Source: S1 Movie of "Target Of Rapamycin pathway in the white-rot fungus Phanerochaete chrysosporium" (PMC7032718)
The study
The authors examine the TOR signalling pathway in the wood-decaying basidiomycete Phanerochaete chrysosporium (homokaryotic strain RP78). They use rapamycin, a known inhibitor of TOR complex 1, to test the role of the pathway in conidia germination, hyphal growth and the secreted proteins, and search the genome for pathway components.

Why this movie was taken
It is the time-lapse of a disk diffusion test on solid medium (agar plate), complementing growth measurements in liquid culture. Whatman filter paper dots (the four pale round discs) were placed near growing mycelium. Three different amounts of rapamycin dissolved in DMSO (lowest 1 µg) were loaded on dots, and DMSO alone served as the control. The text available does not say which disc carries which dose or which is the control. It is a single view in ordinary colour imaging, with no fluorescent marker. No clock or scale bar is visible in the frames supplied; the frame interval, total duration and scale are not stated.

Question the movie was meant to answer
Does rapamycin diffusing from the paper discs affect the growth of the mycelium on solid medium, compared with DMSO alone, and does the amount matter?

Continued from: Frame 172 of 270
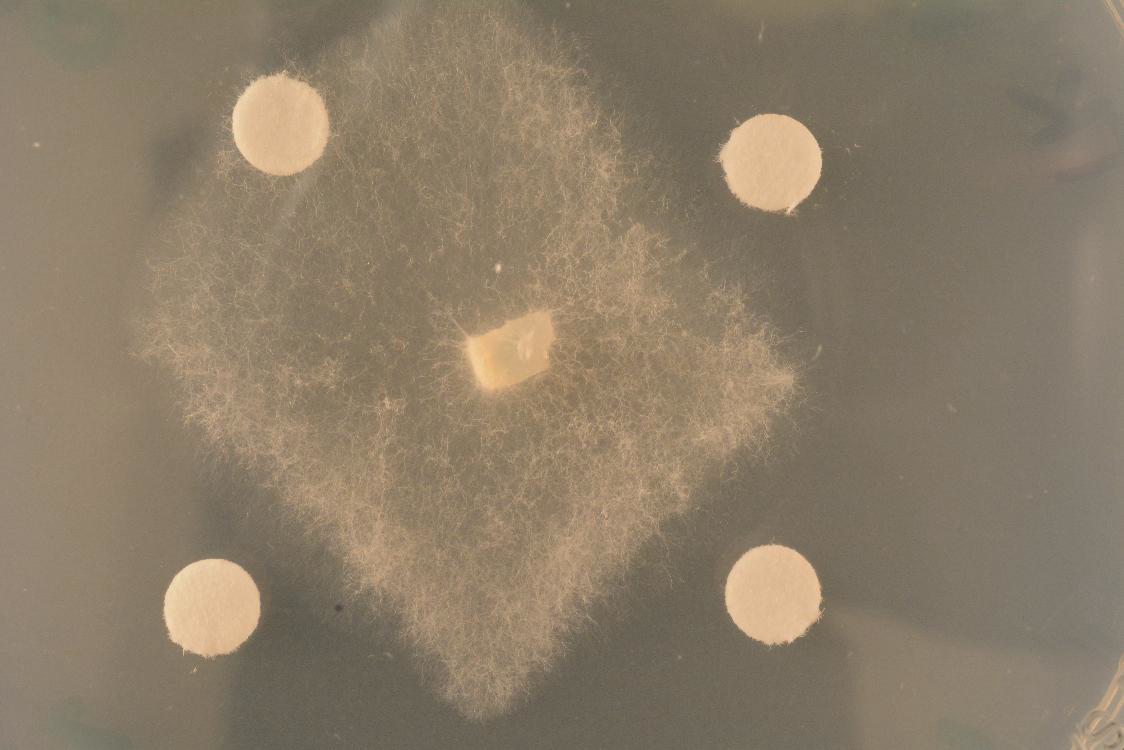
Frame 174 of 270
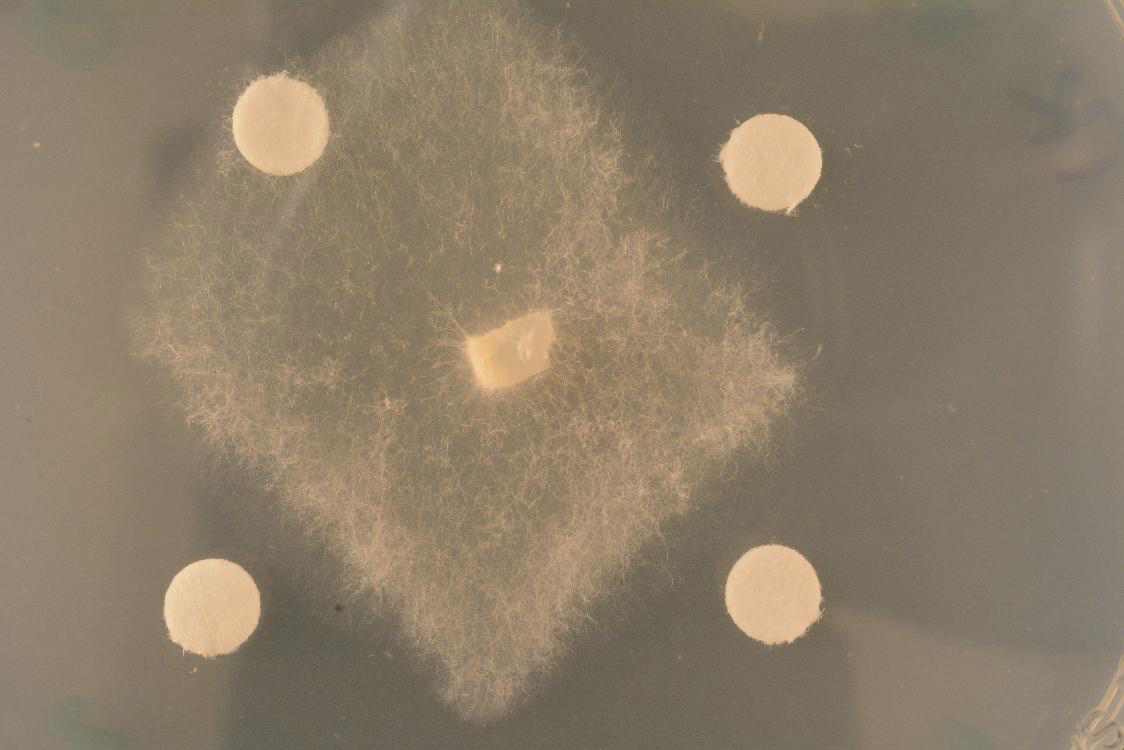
The colony did not visibly change over these two frames. At the recent pace, free hyphal tips in the bottom and left lobes should gain only a little over half a percent of the radius, and any advance here is at the limit of what can be seen. The right corner and the long edges facing the lower discs hold their positions.

A few isolated hyphae reach past the dense edge toward the lower-right disc, and they keep much the same length and curvature here. Some tips have therefore grown farther into the probable rapamycin field than their neighbours, which fits partial restraint, perhaps varying from hypha to hypha. Two frames are too short to measure their advance. The tufted mycelium behind them keeps its arrangement and density. Nothing here ranks the doses.

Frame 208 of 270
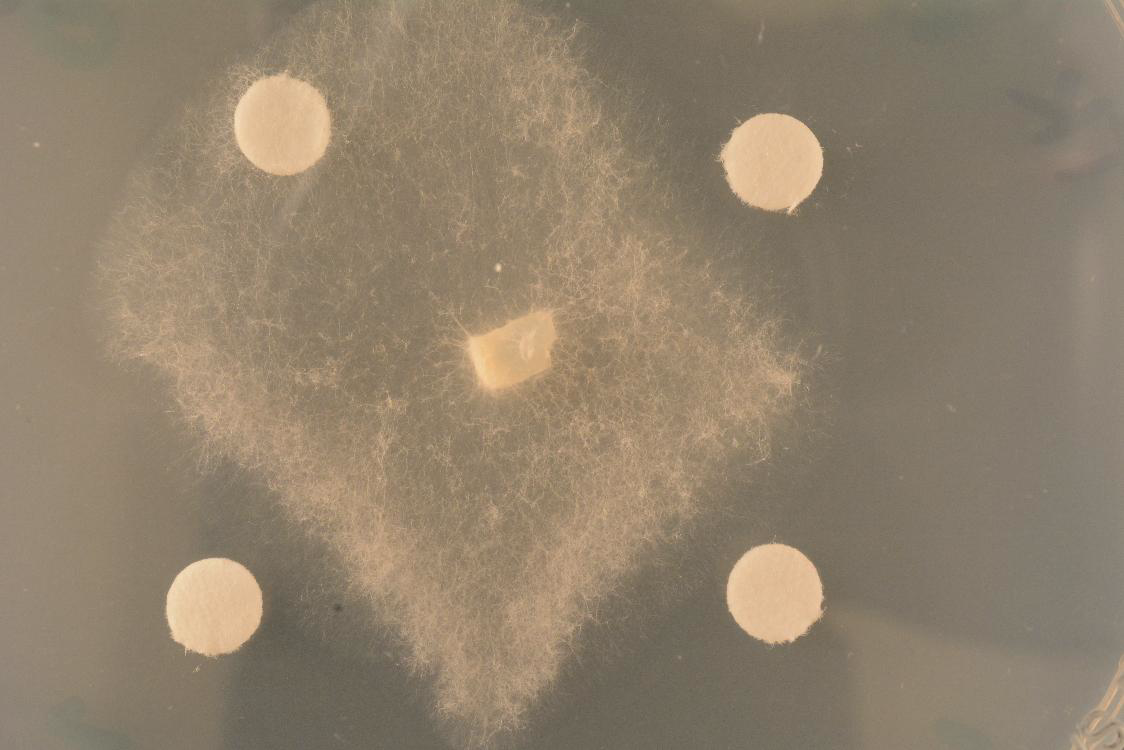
The colony has now grown around the upper-left disc: hyphae fringe its outer side, and a faint, rounded front lies beyond it. Tips there evidently advance past the paper without a lasting clear zone, the strongest evidence so far that this is the DMSO control and that neither paper nor solvent stops growth.

The left lobe adds about 10% to its radius, close to its recent pace, and the bottom lobe extends by at least 6% before its tip leaves the view. The right corner's dense mycelium hardly moves, with only fine hyphae reaching ahead, so restraint persists. Probably TORC1 activity stays too low there to sustain normal tip extension.

Behind the long edges facing the two lower discs, mycelium thickens into broad bands. Ahead of them, a sparse layer of hyphae advances at roughly half the free pace, spreading across much of the gap and coming close to the lower-left paper. Its tips are therefore slowed but not stopped, and what they leave behind is much thinner than the free margin. This separates density from extension, though ageing alone could add some thickness to the bands. A faint haze ahead of the upper-right edge still suggests partial inhibition there. Distance differences prevent a firm dose ranking.

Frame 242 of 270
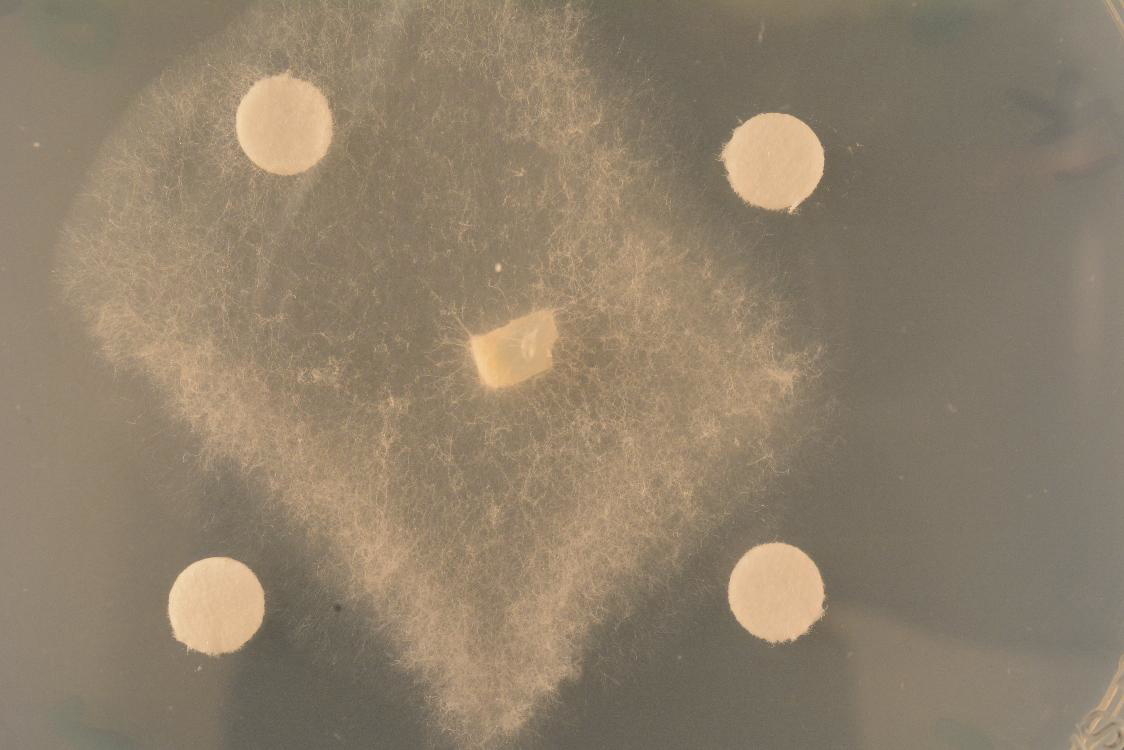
The colony's left lobe now shows both growth states side by side. Hyphae on its flank around the upper-left disc extend as a broad, rounded front, and the lobe adds about 10% to its radius, close to the pace of the last interval. Its other flank, facing the lower-left disc, lengthens into a straight, dense edge that barely moves, with only sparse hyphae beyond it. Because these tips share the same mycelium and medium, a general shortage of nutrients or ageing explains the split poorly. Local TORC1 inhibition by rapamycin fits better, with the upper-left disc as the DMSO control.

Where the mycelium has passed that disc, tufts follow the fine front outward, so filling-in trails normal extension there too.

The sparse hyphae keep creeping: they now reach the lower-left paper and approach the lower-right one, still at about half the free pace. At the right corner they gain only slightly while tufts thicken behind them. The three inhibitory discs are therefore bordered by thinly colonised agar rather than bare zones, so the drug restrains both speed and density without excluding growth. There is still no secure dose ranking. The top and bottom fronts are out of view.

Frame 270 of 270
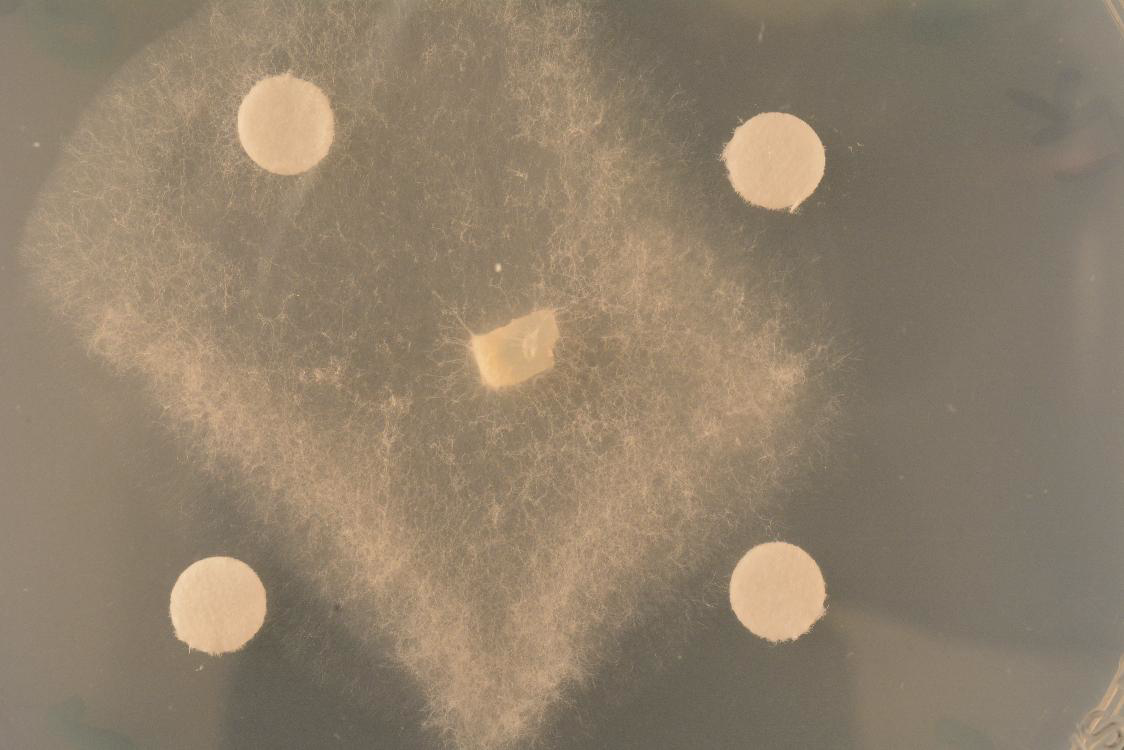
The colony ends the movie with its tips still split between normal and restrained growth. The left lobe adds about 7% to its radius, close to its recent pace, and its rounded front carries on past the upper-left disc with tufts filling in behind. Its flank facing the lower-left disc stays a dense, nearly straight edge. These neighbouring hyphae share one mycelium, so local TORC1 inhibition remains the best explanation, with the upper-left disc the probable DMSO control.

Restraint is leaky, though. Fine hyphae creep a little farther at the right corner and along the upper-right edge, where they come close to the paper. Sparse hyphae now touch the lower-right disc as well as the lower-left one. All three inhibitory discs are thus surrounded on the colony's side by very thin growth. Falling drug levels, adaptation or simply slow residual growth could allow this.

The movie therefore supports rapamycin slowing extension and thinning the advancing mycelium rather than killing it. Whether the amount matters stays open: the three inhibitory discs differ in distance and their doses are unidentified.

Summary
A *Phanerochaete chrysosporium* colony spreads by elongation at its hyphal tips, while branching, and probably aerial growth, thickens the mycelium behind. The frames carry no clock, so timing is by frame number. Up to frame 53 most tips advanced at one pace, about a disc width per 80 frames, but those facing the upper-right disc were already falling behind. By frame 86 extension had slowed toward both lower discs too, while it continued into the gaps and toward the upper-left disc. By frame 123 this contrast had made a rough diamond. By frame 174 the right corner was creeping at about a third of the free pace, dense mycelium bordered the restrained edges, and sparse hyphae were moving beyond them. By frame 208 hyphae had grown around the upper-left disc, and by 270 a broad front lay well beyond it, while sparse hyphae had reached both lower discs and come close to the upper-right one.

In fungi generally, FKBP12-bound rapamycin inhibits TORC1, which promotes protein synthesis and growth. Local TORC1 inhibition by drug diffusing through the agar is the likely cause, though the movie does not show TOR activity.

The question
The movie answers this partly. It gives good evidence that something diffusing from three discs slows mycelial extension: between frames 86 and 122 the fronts facing them moved at roughly a quarter to a half of the free pace, and the dense edges persist in frames 174 and 270. Mycelium passes the upper-left disc at full pace without a clear zone, so that disc is probably DMSO alone, and paper and solvent do not explain the slowing. This identity is inferred from the growth, so a disc key is needed to confirm it. Slow extension continues, so the mycelium is not uniformly killed. Whether amount matters remains unanswered. Strong slowing began when the front was roughly 0.6 disc widths from the upper-right paper and 0.7–0.8 from the lower two, but the colony arrived at different times, doses are unidentified, and there is one plate.

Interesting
1. Mycelium thickens behind slowed fronts, and a coarse network lay near the lagging right-hand edge by frame 53. Rapamycin may limit extension more than branching or aerial growth; in *Ustilaginoidea virens* it shrinks colonies but increases branching (PMC12028740). I am confident of the thickening, but less so of the cause; ageing or accumulation behind a slow front could contribute. Some tufts facing the upper-right disc later thin out (frames 139 to 172), perhaps by collapse of aerial hyphae. Microscopy of branching and dry-weight measurements across the edge would test this.

2. Sparse hyphae leave the restrained edges and, after about frame 157, move toward the lower discs at roughly half the free pace, faster than those fronts moved before. They could reflect adaptation, drug loss or residual slow growth. Their presence is fairly certain, the cause unknown. Subculturing them onto fresh rapamycin, and assaying drug in the agar, would separate these.

3. Free lobes kept extending at a broadly steady pace while flanks of the same colony stalled. Inhibition may stay local, with little drug or growth-stopping signal carried through the mycelium. I am moderately sure, because spread of weak effects would be missed. Growing one colony across a split plate with drug on one side, tracking labelled rapamycin and TORC1 target phosphorylation, would test it.

